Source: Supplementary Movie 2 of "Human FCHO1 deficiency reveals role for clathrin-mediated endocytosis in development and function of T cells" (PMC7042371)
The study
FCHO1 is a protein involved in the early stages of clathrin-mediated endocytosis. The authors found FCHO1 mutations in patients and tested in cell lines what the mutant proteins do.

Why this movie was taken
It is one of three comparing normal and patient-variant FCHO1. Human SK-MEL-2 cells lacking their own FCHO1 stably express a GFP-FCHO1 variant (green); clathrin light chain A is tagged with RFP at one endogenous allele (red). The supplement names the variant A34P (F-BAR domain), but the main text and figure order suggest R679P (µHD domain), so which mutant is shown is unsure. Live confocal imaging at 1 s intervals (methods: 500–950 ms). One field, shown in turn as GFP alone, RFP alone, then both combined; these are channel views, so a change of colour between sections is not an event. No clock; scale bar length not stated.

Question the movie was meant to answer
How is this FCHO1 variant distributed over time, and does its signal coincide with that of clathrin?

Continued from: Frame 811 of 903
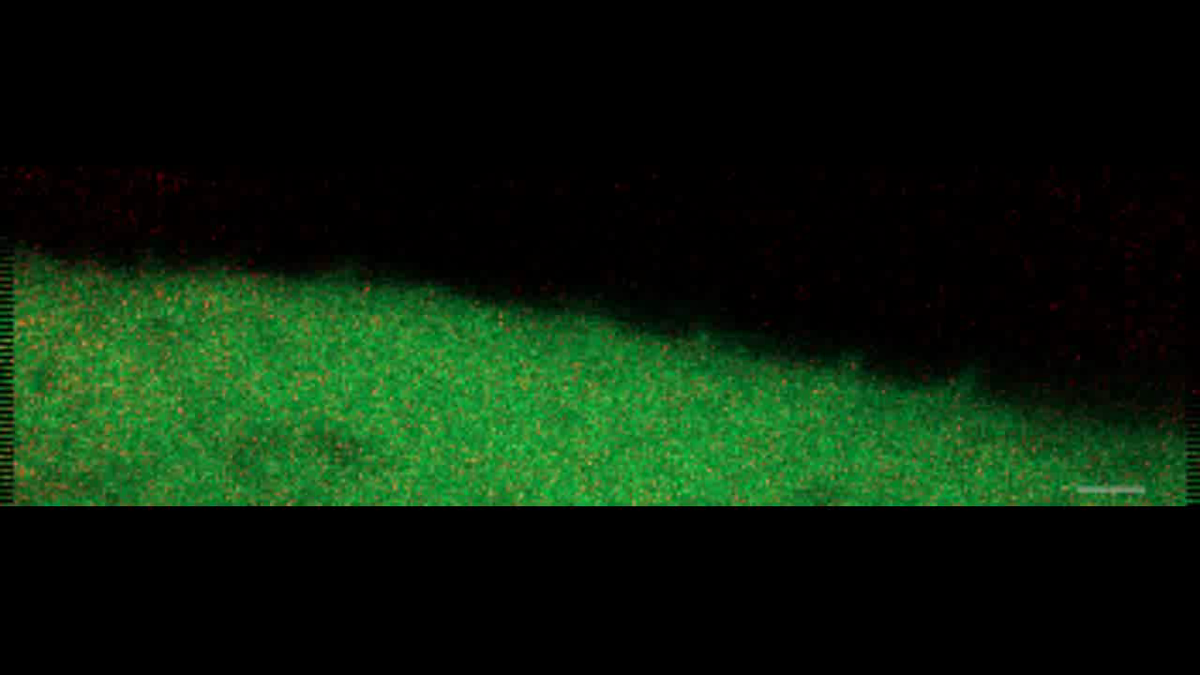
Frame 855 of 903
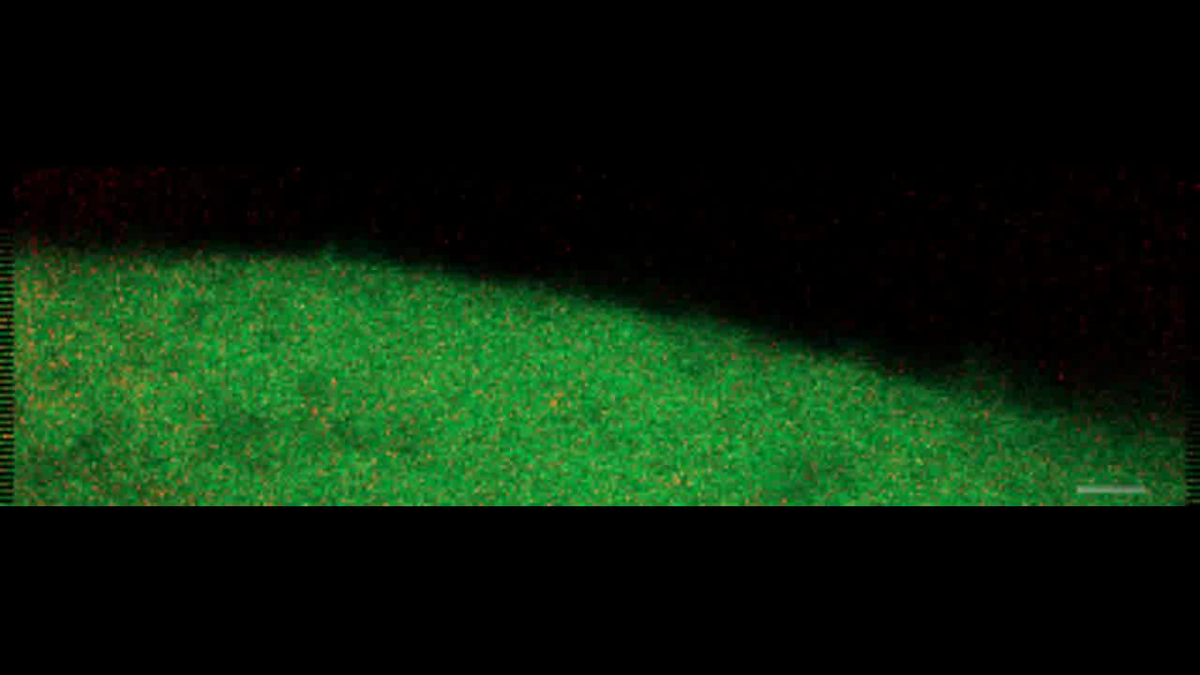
The cell probably keeps pushing out the middle of its margin over these 44 seconds or so, and both the mutant FCHO1 and diffuse clathrin fill the new space without concentrating at the edge. The middle bulges steadily while both ends hardly move, repeating the uneven advance in the GFP series, so this is the same event rather than a second one. Small mid-edge projections merge into a smoother outline and the pointed protrusion sinks to a faint stub, perhaps as actin-driven spreading takes up the slack membrane.

Deeper in, the elongated GFP-poor patch breaks into fainter pieces, and another dim area becomes clearer toward the thin end, probably organelles shifting. Neither gains a lasting clathrin coat. A few compact clathrin specks stand out in the latest view, some beside a dim patch, but were not evident 7 seconds earlier, so they may be noise. GFP is not raised with them. After more than four minutes of this view, no persistent site holds both proteins.

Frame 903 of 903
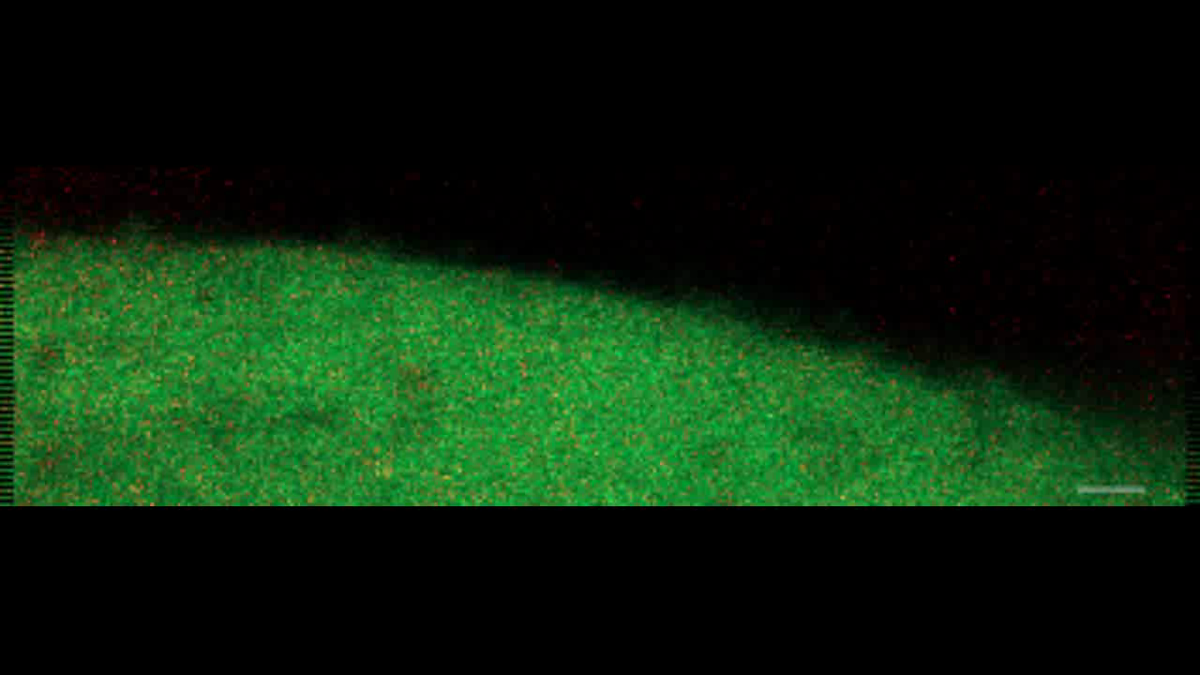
A clathrin-bearing organelle probably enters focus well inside the margin in the last 10 seconds or so, and the mutant FCHO1 stays out of it. A rounded patch is poor in GFP, and clathrin light chain there is itself moderately raised in the averaged signal, so the contrast is not only low GFP. It matches the rounded dim patch that ended the GFP series. The elongated dim patch nearby holds less clathrin than its surroundings, so the excluded organelles again look mixed.

A tight clathrin cluster close to the margin, toward the thin end, is the same one seen late in the RFP series. It reaches nearly twice the surrounding level about 15 to 20 seconds before the end and is gone within about 10 seconds. GFP does not rise there. That is brief for a typical productive pit, but an abortive coat or a pit crossing the focal plane would fit.

The margin creeps outward at the middle and thicker end, as before, and the mutant stays dim in the small projection at the thicker end.

Over five minutes, then, this variant behaves as a soluble protein, and the few clathrin clusters that stand out do not gather it. That fits failed recruitment, but those clusters are not proven pits, and the movie cannot identify the mutation.

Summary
In other work, FCHO proteins mark plasma-membrane sites where clathrin-coated pits begin and help bring in and open AP-2 (PMC9054013). Here the mutant instead behaves as a soluble protein, evenly filling the cytosol throughout about 5 minutes (1 s per frame), shown three times: GFP, RFP, then both. No GFP spot holds its place. Clathrin light chain is mostly a faint, reshuffling haze that bleaches slowly, but a few clusters stand out for about 10 to 35 seconds, and GFP does not gather at them.

The cell margin advances unevenly, by a little over one scale bar at the thicker end and middle but only about half that at the thin end. It moves quickly in the first 40 seconds, nearly stops from about 2 to 3 minutes, then bulges most at its middle at about 3.5–4 minutes. Actin-driven spreading is likely, though focus change may contribute. A protrusion rises near the thin end within 15 seconds, is pointed by about 3.5 minutes and sinks to a stub by about 4; the mutant stays dim in it. GFP-poor bodies, probably organelles, move, blur and sharpen throughout. Most hold slightly less clathrin than the cytosol around them; a few hold more, including a rounded one that ends the recording.

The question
The movie answers this largely for distribution and partly for coincidence. The mutant is diffuse and cytosolic from start to finish, with no lasting puncta (frames 1–301, for example 1 and 209). In the companion wild-type movie, by contrast, GFP-FCHO1 forms many lasting spots along the cell margin. For coincidence, a few clathrin clusters can be scored: one near the thin end at about frames 382–414 (683–715 in the combined view), and one near the margin at about 580–590 (881–891). Clathrin reaches about twice its surroundings there, while GFP stays within a few per cent of its own when clathrin peaks. In the wild-type movie, clathrin clusters usually carry raised GFP, although its thin, folded rim exaggerates the match. So the variant does not visibly gather with clathrin where clathrin can be seen. The clusters are few and not proven pits, and a high soluble pool or the focal plane could hide weak recruitment. It cannot identify A34P or R679P.

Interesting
1. The mutant shows no membrane rim and stays dim in protrusions. In other work, FCHO1 pieces without the µHD spread diffusely on the plasma membrane, while GFP alone is cytosolic (PMC4215538), so loss of membrane binding is one reading; excess protein hiding a membrane pool, or cleaved GFP, could look the same. I am confident of the pattern, not the cause. Immunoblotting, FRAP, membrane fractionation and wild-type protein at matched expression would help separate these.

2. Clathrin still gathers at a few places without visible FCHO1. Some clusters may be pits, and endocytic coats persist in cells lacking FCHO1 and FCHO2 (PMC4215538), but endosomes or carriers are possible and many coats are probably missed; confidence is moderate that the clusters are real and low on their identity. TIRF imaging of clathrin and AP-2 in parental, FCHO1-null and wild-type-rescued cells, with transferrin uptake, would test this.

3. Some GFP-poor bodies carry clathrin (around frames 603–607, beneath the thicker margin at about 733–769, and at the end), while most do not. They may be a mixture of endosomes or Golgi carriers and uncoated organelles. Exclusion of GFP is secure, and clathrin is raised in RFP measured alone for these few, so low GFP is not the whole explanation; identity is a guess. Rab5, TGN46 and LAMP1 markers would test this.

